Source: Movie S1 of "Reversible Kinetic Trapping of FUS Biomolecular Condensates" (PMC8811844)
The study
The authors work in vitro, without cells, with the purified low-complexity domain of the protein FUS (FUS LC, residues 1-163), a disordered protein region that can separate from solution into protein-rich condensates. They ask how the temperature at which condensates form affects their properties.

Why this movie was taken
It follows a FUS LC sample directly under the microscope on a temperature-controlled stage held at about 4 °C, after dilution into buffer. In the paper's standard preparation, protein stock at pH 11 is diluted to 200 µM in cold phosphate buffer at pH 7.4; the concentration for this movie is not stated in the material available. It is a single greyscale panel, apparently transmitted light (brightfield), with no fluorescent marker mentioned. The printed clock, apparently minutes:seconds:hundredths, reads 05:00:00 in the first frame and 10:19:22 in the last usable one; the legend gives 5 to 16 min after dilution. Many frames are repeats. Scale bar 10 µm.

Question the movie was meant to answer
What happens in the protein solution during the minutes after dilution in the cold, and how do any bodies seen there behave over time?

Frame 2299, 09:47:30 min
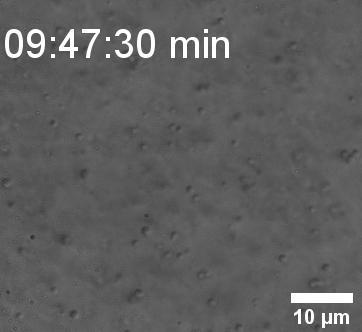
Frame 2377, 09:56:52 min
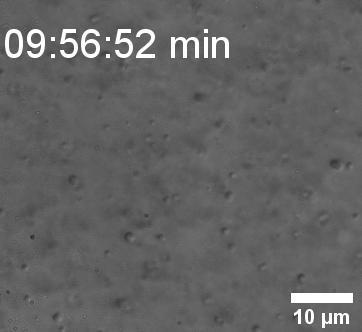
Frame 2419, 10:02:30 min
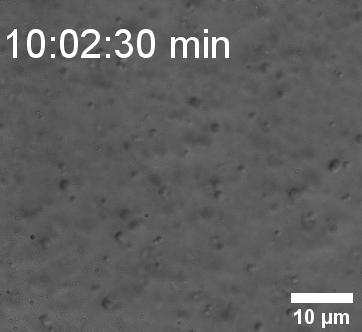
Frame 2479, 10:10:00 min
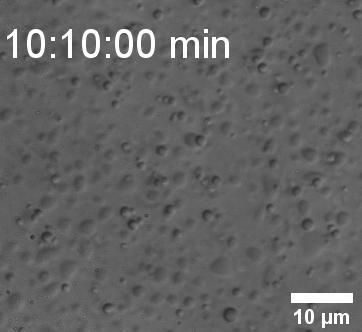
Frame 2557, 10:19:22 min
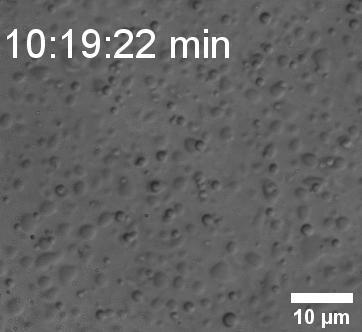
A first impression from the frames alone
Two kinds of condensate coexist at the probable glass surface: compact round bodies and broad faint bodies. Frames show compact, high-contrast round bodies of about 1-2 µm side by side with broader, low-contrast bodies of about 2.5-4 µm that hold their layout to the end. No body this broad was followed in suspension. Established: protein condensates can wet glass and spread into thin caps, which look faint and wide in brightfield. Inference: some FUS LC condensates at 4 °C may have been fluid enough to spread while neighbours kept a droplet shape. That would imply mixed material states, or wetting that depends on age or arrival time, which matters because the suspended doublets hardly fuse. Defocus or a different height is the main alternative.

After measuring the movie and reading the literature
Cold FUS droplets probably flatten onto a surface
In one movie of cold FUS protein, a fixed layer holds broad, faint, often angular bodies beside compact round ones, and one round droplet (1 of 1 clean case) stops jittering and turns fainter within about two seconds, which fits droplets spreading on a chamber surface but does not show that they are made of different material.

No other movie and no height measurement exist, so surface wetting here is inferred, and mixed material states are untested. Two measurements go against the first reader's wording: the bodies form a continuum rather than two classes, and compact bodies are held nearly as firmly as broad ones.

What is there is still striking. Near the end, focus moves from suspended droplets into a crowded layer that drifts as one sheet. Of 160 bodies fitted, 37 are broad and faint, about 2.6 µm across, and 26 compact, about 1.8 µm. A few flat, angular patches reach about 4 µm. With one detector, each layer frame holds 31-38 broad bodies of middling contrast; each of 25 suspension frames holds 0-6, median 1.

Defocus is the obvious rival. Blurred compact bodies have thick edges for their width (ratio 0.59-0.72), while 35 broad bodies are as crisp in proportion as focused droplets (0.44 v 0.49). Through the focus change 28 broad bodies stayed broad as compact ones sharpened. A second sharpness measure did not separate broad bodies from blur, so defocus keeps about 10%. Angular outlines help tip the balance to thin caps pinned on a surface.

One droplet may show how a cap forms. It loses about a third of its contrast within a few frames and its steps shrink from 0.25 to 0.07 µm, with little change in the rest of the layer. Its final image was mostly absent from that place beforehand. It is the only clean case of three flagged, and its widening sits at the fit limit. Most caps were present before focus arrived.

Whether compact droplets resist merging with caps cannot be counted: neither of two contacting pairs was tracked throughout. Arrival time or surface patchiness explains the mixture without different material states.

The paper cites the movie for arrested coalescence and does not discuss spreading. Brightfield used unprepared coverslips, and Fig S2a at 30 min shows similar pale patches, uncommented. Its viscosity data come from mature samples at room temperature. Laf1 droplets are known to wet bare glass to about 30° in 10 min. So this is mainly a known surface effect in a new sample, useful as a warning that caps may pass for another condensate type. Confocal stacks at 4 °C on bare and non-wetting glass would decide.

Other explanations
1. Defocus or different height: about 10%. For: equal high-frequency content to a 2 px blur; small faint bodies keep gaining contrast (8.5 to 12.2, n=27), so part of that group may be out of focus. Against: rim ratio, focus pass, angular outlines. Gaussian blur is not true optical defocus.
2. Less refractile but equally tall bodies: about 7%. Contrast cannot separate thickness from refractive index. Against: angular, flat-topped outlines.
3. Dirt, dried protein or surface relief: about 5%. Against: graded droplet-like sizes, and similar patches in another preparation (Fig S2a). No clean-surface control.
4. Other, unnamed: about 3%.
Within wetting: patches may have nucleated and grown on the surface rather than spread from landed droplets; one transition favours landing for one body only. A second material state as an added cause: about 10-15%, no evidence for it and no bimodality.

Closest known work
Nearest: PMC10586374 (opened, passages): Laf1-AK-Laf1 droplets partly wet bare glass at 30 ± 10° about 10 min after deposition and go on to complete wetting. Same: thin caps of a disordered-protein condensate on glass in minutes. Differs: other protein, not cold-trapped. Left as new: only that a cold-formed FUS LC sample, reported to arrest fusion, shows cap-like bodies.
PMC11919390 (opened, passages): Ddx4N contact angles on untreated and siliconised glass and a model membrane; other protein, no arrested fusion.
PMC12479745 (opened, passages): FUS condensates on surfaces by AFM; ageing over hours; wetting not studied in the passages read.
PMC11288893 (opened, passages): solid surface of ageing FUS droplets; no wetting measurement in those passages.
PMC11788481 (abstract opening only): arrested coalescence in simulation; no substrate.
No paper on cold-trapped FUS LC wetting was found, but the 8 keyword searches were noisy.

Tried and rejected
Two separate classes: came out against. High-frequency content as a test against blur: did not discriminate. Width and contrast alone against blur: insufficient, so rim shape was used. Thickness map by shear integration: too streaky. Forward tracking of compact bodies: 19 of 51 reached the end, partly bad wide fits; not used as a negative. First event search: 0 found, but missed the visible event, so discarded. Relaxed search: 3 flagged, 1 clean. Contact persistence: 0 of 2 pairs tracked throughout, so no claim. Contact angle: not derivable, thickness and refractive index are mixed.

